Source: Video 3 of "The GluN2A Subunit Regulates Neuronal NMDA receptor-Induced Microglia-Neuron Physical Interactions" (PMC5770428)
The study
The authors image microglia, the resident immune cells of the brain, in acute slices of mouse hippocampus. They apply glutamate or NMDA, which activate NMDA-type glutamate receptors on neurons, and ask what governs physical interactions between microglia and neurons, using receptor-subunit blockers, different ages and different hippocampal regions.

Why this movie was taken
It belongs to the comparison of ages. Left panel: slice from a 7-day-old mouse (P7). Right panel: slice from a one-month-old mouse ("1 Mth"). Both are hippocampal CA1 from CX3CR1-GFP/+ reporter mice, in which microglia express GFP (green); neurons are not labelled. Images are maximum projections of two-photon stacks. The slices are filmed for 5 min before and 15 min during bath application of 1 mM glutamate; the label "Glu" marks the treatment. The clock runs from 00:00 to 00:20 (h:min), 21 frames, so about 1 min per frame. Scale bar 25 µm.

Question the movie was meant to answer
How do microglia and their processes behave before and during glutamate application, and does this depend on the age of the animal?

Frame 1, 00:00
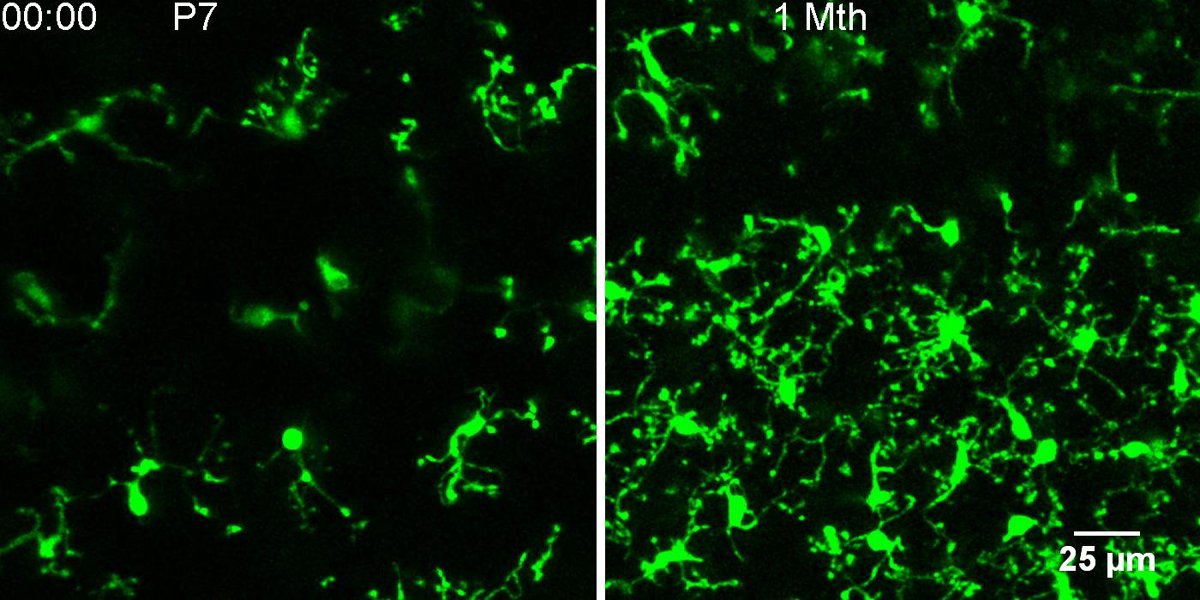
Microglia survey hippocampal tissue by extending and retracting fine processes around neurons that carry no label here. CX3CR1-driven GFP fills the microglial cytoplasm, so somata and processes both show. In earlier work, this surveillance depends on actin remodelling and on potassium channels such as THIK-1, while ATP released by neurons or damaged cells draws processes toward its source through P2Y12 receptors. Bath glutamate will open NMDA receptors on the neurons; microglia are thought to respond largely indirectly, to what those neurons release. The two ages ask whether both the neuronal signal and the microglial ability to answer it are mature.

At this baseline, before glutamate, the P7 microglia are sparse and still immature: a few short or thick branches leave each soma, some ending in bulbs, one cell is nearly round, and wide territories hold no process. By one month the cells have multiplied or settled into a much denser network, with many thin, branched processes filling the neuropil between somata. The band with few microglia above that network is probably the pyramidal cell layer, packed with neuronal bodies. The bulbous tips in both slices may be motile endings or a mild reaction to slicing; a single frame cannot show movement.

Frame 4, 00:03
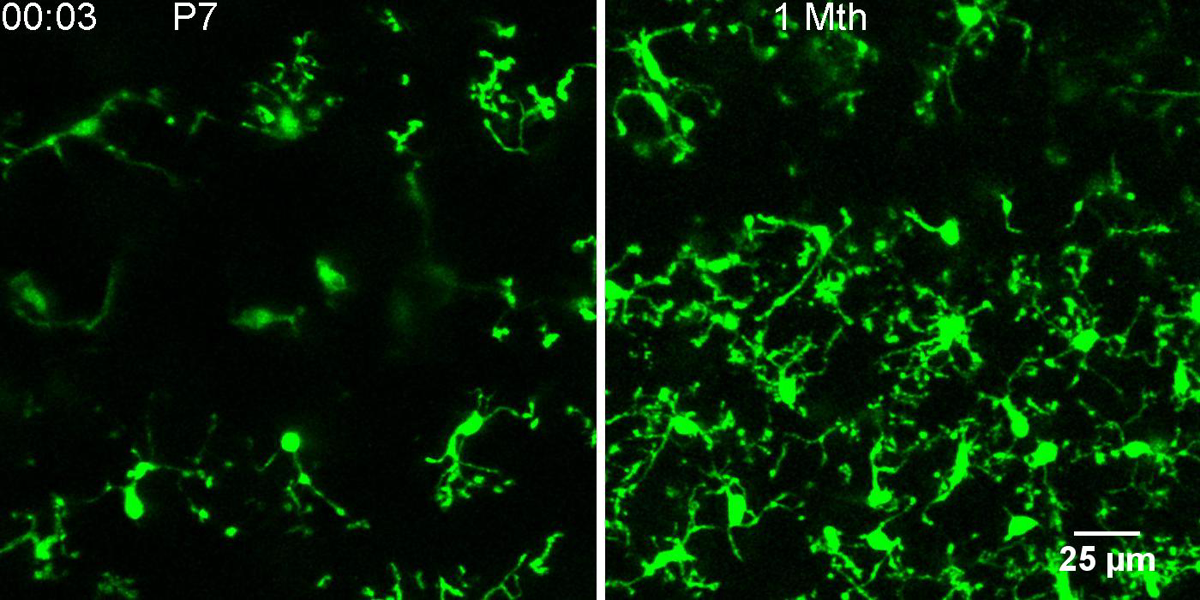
Before any glutamate arrives, microglia at both ages are already surveying: their cell bodies hold position while the fine processes are remodelled within a minute or two. In the P7 slice, the branched cell at lower right reshapes its curled, thick lower arbor into thinner, spread branchlets, and the bushy cell at the top rearranges its tips. In the one-month slice, many cells extend, bend or withdraw short branchlets at once, with no shared direction. Such scattered turnover argues against a common attractant and fits local actin assembly and disassembly at individual tips; a branch leaving the imaged depth could mimic some retractions.

Several bulbous endings change shape or place, so at least some are motile tips, as the first note allowed. The immature cells can therefore move their processes before treatment. The one-month network shows more change overall, but it also has many more processes, so this does not show that each cell is faster.

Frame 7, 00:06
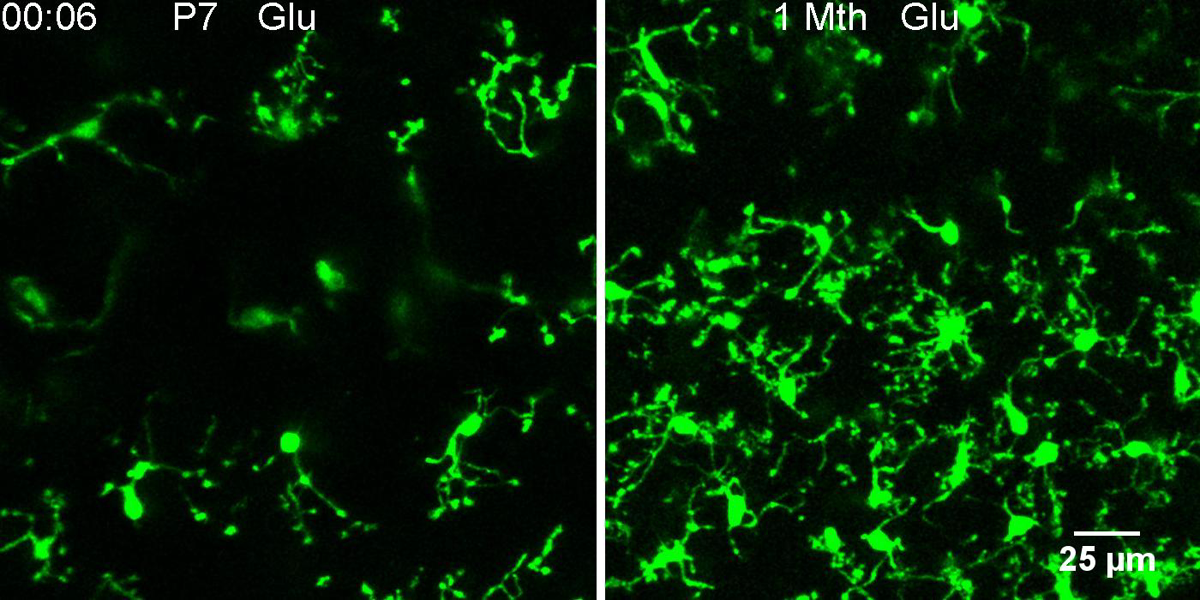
Microglia at both ages are still doing baseline surveillance, with no recognisable response to glutamate yet. The treatment label has only just appeared, and the drug probably still has to wash in, diffuse into the slice and activate neurons before any secondary signal reaches these cells.

In the one-month slice, a microglial cell at the edge of the network, beside the sparse band, withdraws its long lower process by roughly 14 µm. Most of this happens by 00:05, at about 6 µm per minute and before the treatment label, so glutamate did not start it. The tip rounds into a bulb as it shortens, while another branch of the same cell pushes its tip a few micrometres toward the band. Opposite movements within one cell suggest that each branch regulates its own cytoskeleton. Some bulbs are therefore retraction endings, perhaps filled by cytoplasm from the collapsing shaft.

The P7 microglia keep their somata in place and reshape only their tips and side branches, including those of the curled cell at upper right. Neither population converges on shared targets or lengthens as a group; across the one-month network, gains and losses almost cancel.

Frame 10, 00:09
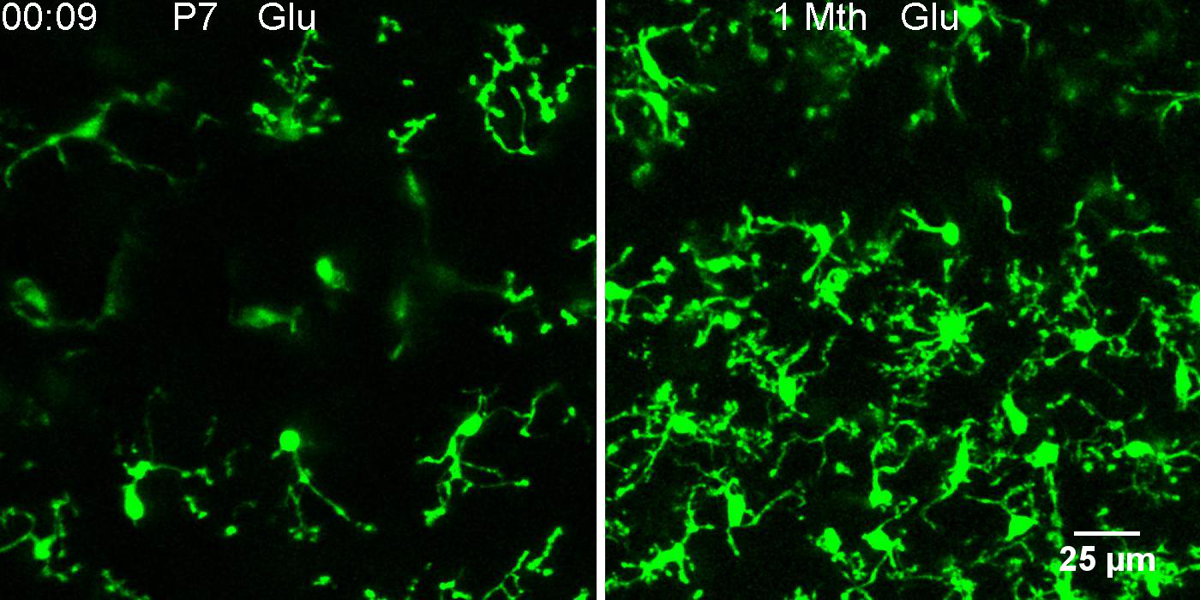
Three to four minutes into glutamate, microglia at both ages still remodel branch by branch, without a sustained collective response. In the one-month network, GFP-filled processes cover about 5–6% more area within the first minute after the label, but gains and losses then cancel until 00:09. A single step of this kind, shared by the blurred tissue above the sparse band, fits a slight change of depth or brightness at least as well as outgrowth. Individual cells do extend: several deep in the network carry thinner, longer processes, and a cell below the sparse band spreads a fuller set of branchlets on one side. If neurons are already releasing an attractant such as ATP after NMDA receptor activation, it has not yet shifted the balance.

The edge cell keeps withdrawing its lower process, by another 8 µm or so. Because this retraction began two to three minutes before the treatment label and its neighbours are not retracting together, it is probably local turnover rather than a response to glutamate.

The P7 cells keep their somata in place. The lower-right cell holds a straighter, more continuous side branch, while the round cell draws its upper process back almost to the soma and its lower branch looks smoother. Immature microglia thus stay motile in glutamate, without clear coordinated outgrowth.

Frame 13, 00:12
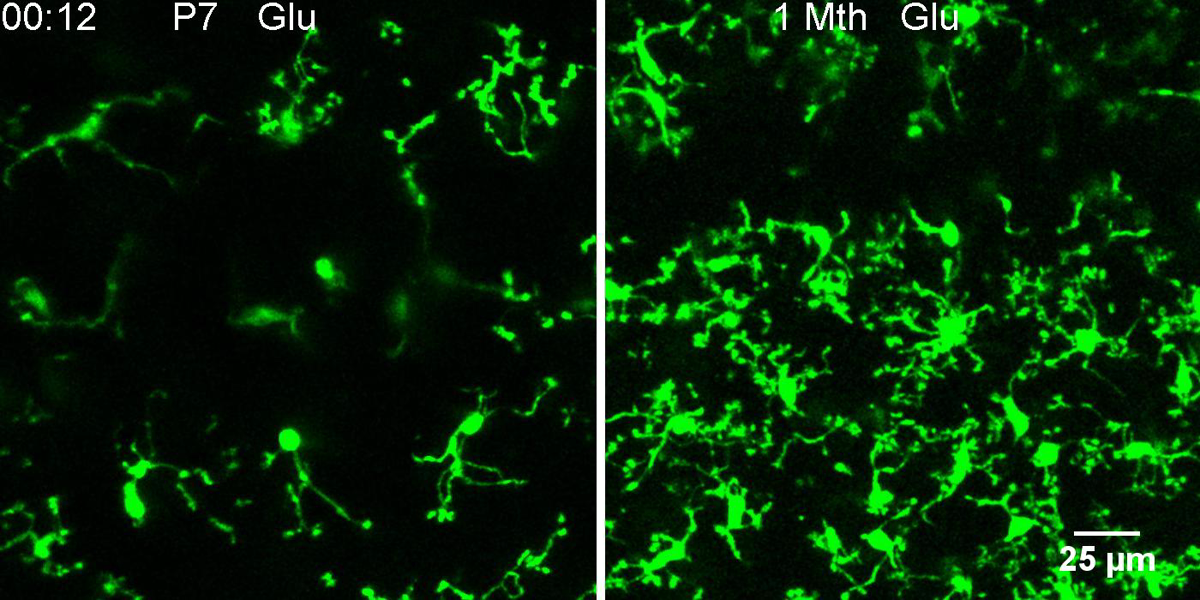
Six to seven minutes into glutamate, the one-month microglia begin to gain more process than they lose, though not yet as a whole population. From about 00:10 additions outrun withdrawals, and by 00:12 processes cover some 6% more of the network than at 00:09, with about half of its area gaining. Beneath the sparse band, cells put small branchlets and bulbous tips into neuropil that was emptier, which could be early outgrowth in response to ATP from glutamate-activated neurons, although branchlets shifting into the imaged depth could add to it. Just below, one cell's curled ending, already present before glutamate, changes from a single ring to two adjoining rings, as if cup-shaped tips were wrapping around small unlabelled structures; contact or uptake is only a guess.

Deeper in the network, another cell pulls back its long side process by roughly 12–15 µm over three minutes, leaving a stubby, irregular branch, so single branches still follow local control.

The P7 microglia keep their somata fixed and remodel modestly at branch ends. One vertical process looks brighter and more beaded, possibly through a change in depth, and there is no common outgrowth.

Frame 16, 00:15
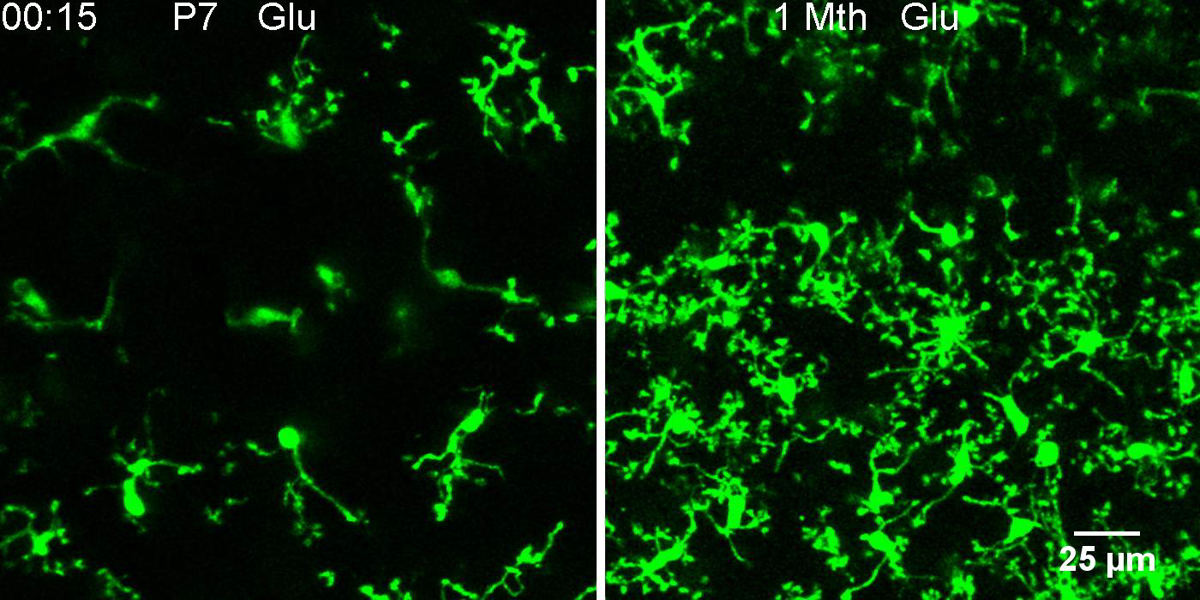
Nine to ten minutes into glutamate, the one-month microglia shift clearly to net outgrowth, building on the change that began before 00:12. Across the network, cells add many short, bulb-tipped branchlets, some within a minute or two, so that processes cover about 16% more area than three minutes earlier and nearly three quarters of the network gains. Somata stay put. One cell deeper in the network raises a tufted cluster beside its soma, and another near the scale bar shows long, thin processes running away from its body. Because most somata look unchanged, a shift in depth is unlikely to explain all of this. Many cells extending together, in varied directions, fits ATP released from many glutamate-activated neurons rather than one point source.

Processes also enter the sparse band: from the tissue above, one lengthens into it by roughly 10 µm, and near the network an ending curls from a cup into a ring that may surround an unlabelled neuronal structure.

The P7 microglia still trade gains for losses: the lower-right cell withdraws a side branch by roughly 16 µm, mostly within two minutes, while the round cell pushes its upper process out again. The brightening soma on the vertical process probably moved into the imaged depth.

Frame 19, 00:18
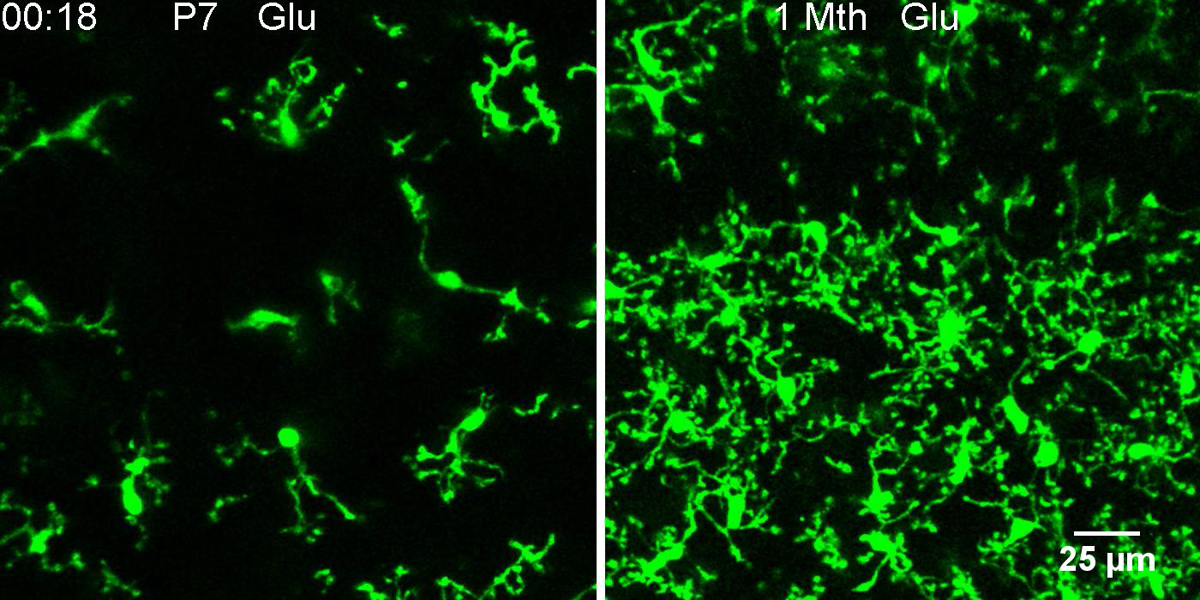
Twelve to thirteen minutes into glutamate, the one-month microglia sustain their outgrowth, covering about 13% more of the neuropil than at 00:15 while their somata stay put. In mid-network, a cell builds its upper branch step by step toward a neighbour, leaving little gap between their arbors, while its looped side ending is remodelled. More endings now enter the sparse band, from its lower edge and from the tissue above, chiefly between 00:16 and 00:18. Gains in many directions fit diffuse neuronal ATP better than one source. Losses also rise, including thinning of the long processes near the scale bar, so cells turn over branches faster rather than simply adding them. The ring in the sparse band is gone within about a minute, so any wrapping there was brief.

The P7 microglia remain motile and locally mixed: the lower-left cell withdraws most of a side branch, roughly 15 µm, but sprouts bulbous branchlets close to its soma; the round cell's upper process lengthens and its lower arbor forks; and a cell at the lower border adds short side branches. A small central cell shows short branches as its body dims, so a depth change could reveal them. Immature cells therefore can extend; what seems missing is a shared push outward, whether from weaker neuronal release or weaker purinergic sensing.

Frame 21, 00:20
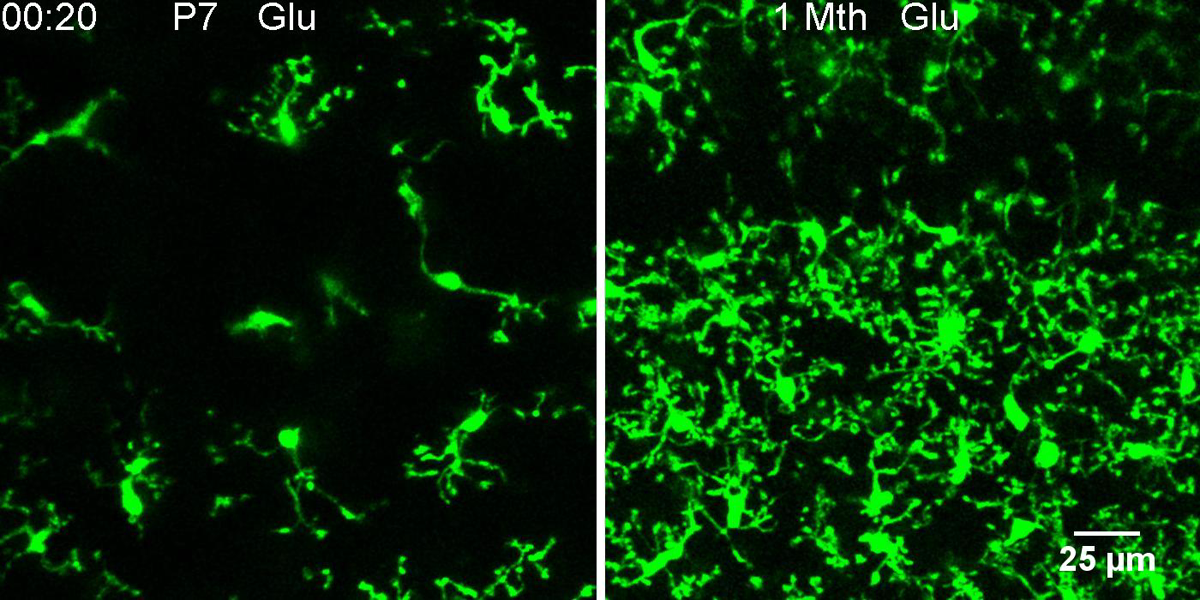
Fourteen to fifteen minutes into glutamate, the one-month microglia are still expanding, but at about half the pace of their fastest outgrowth: processes cover some 5% more of the network than at 00:18, and losses now offset most of the gains. Along the edge of the sparse band coverage has levelled off, while deeper neuropil continues to fill. A bushy cell beneath the band forms a stack of short, finger-like branchlets beside its soma, while a straight process on a nearby cell gives way to scattered tufts. Processes also shift within the sparse band, where one above the network becomes longer by several micrometres. This fits a lasting, diffuse signal such as neuronal ATP acting on cells that keep remodelling, though neither ATP nor its receptors are tested here.

The P7 microglia still exchange branches without shared outgrowth: the bushy top cell opens its curled tips into a spread fan, while the lower-left and round cells lose a little of the arbor they had gained. Both ages are motile; the collective outgrowth appears only at one month, in one slice per age with very different densities.

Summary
Microglia survey hippocampal tissue by extending and retracting fine processes from stationary somata. At 00:00 the P7 cells are sparse with few, often thick branches, whereas the one-month cells form a dense, finely branched network. Before glutamate, tips at both ages turn over without shared direction, as expected of locally controlled actin; one edge cell starts withdrawing a long process at about 00:03 and continues through 00:09. Little changes collectively in the first minutes of treatment. From about 00:10, and clearly by 00:15, one-month cells add many short, bulb-tipped branchlets faster than they lose them. By 00:20 their processes cover about 45% more of the network than at 00:09 and enter the sparse band, probably the pyramidal layer; growth has slowed but not stopped. The P7 cells keep trading branches. The delay and varied directions would fit a diffuse signal from glutamate-activated neurons. In other work, this global extension after glutamate or NMDA depends on NMDA receptors and on microglial P2Y12 (PMC5237828), but this movie tests neither.

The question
The movie answers this partly. Microglia at both ages move their processes before glutamate (00:00–00:05). During glutamate, the one-month cells shift to net outgrowth (compare 00:09 with 00:15 and 00:20), while P7 cells remain motile without a strong collective response: some gain branchlets as others lose them, and part of their modest rise in signal (about 10–15% after 00:06) comes from cells moving into focus. The study's companion recordings agree: with NMDA, one-month processes expand by about a third while P7 cells do not, and glutamate expands CA1 arbors far more than those in the dentate gyrus, which argues against time in the bath alone. The cause of the age difference is not visible. Each age is one slice, densities differ greatly, and there is no vehicle control or neuronal label. Neuronal contacts cannot be seen. Immature glutamate responses, weaker neuronal release and weaker microglial sensing all remain possible, although postnatal hippocampal microglia can extend processes toward applied ATP (PMC4379915).

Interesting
First, one-month processes form ring-shaped endings. One in the network is a curl already present before glutamate that shows two adjoining rings at 00:12; another forms in the sparse band at 00:14–00:15 and is gone by 00:16. They may wrap neuronal structures, the second only briefly. The rings are fairly clear, but wrapping is a guess; labelled neurons and faster volumetric imaging would test it.

Second, by 00:20 one-month processes reach into the sparse band from the network below, and a process from the tissue above grows about 10 µm into it between 00:12 and 00:15. Pyramidal somata may attract them. Confidence is moderate for the entry and low for the cause: sideways drift is negligible, but tissue swelling or a depth change could contribute. Measure tip directions against labelled neurons, with and without NMDA receptor or P2Y12 blockers.

Third, P7 cells differ from one another: between 00:12 and 00:20 the lower-left cell loses long side branches but grows a compact tuft near its soma, while the lower-right cell loses one branch and then gains branchlets on its other side. Individual maturation or local signals might explain this. Confidence is moderate for the shape changes, low for the cause; track many cells in deeper stacks, then stain for P2Y12.

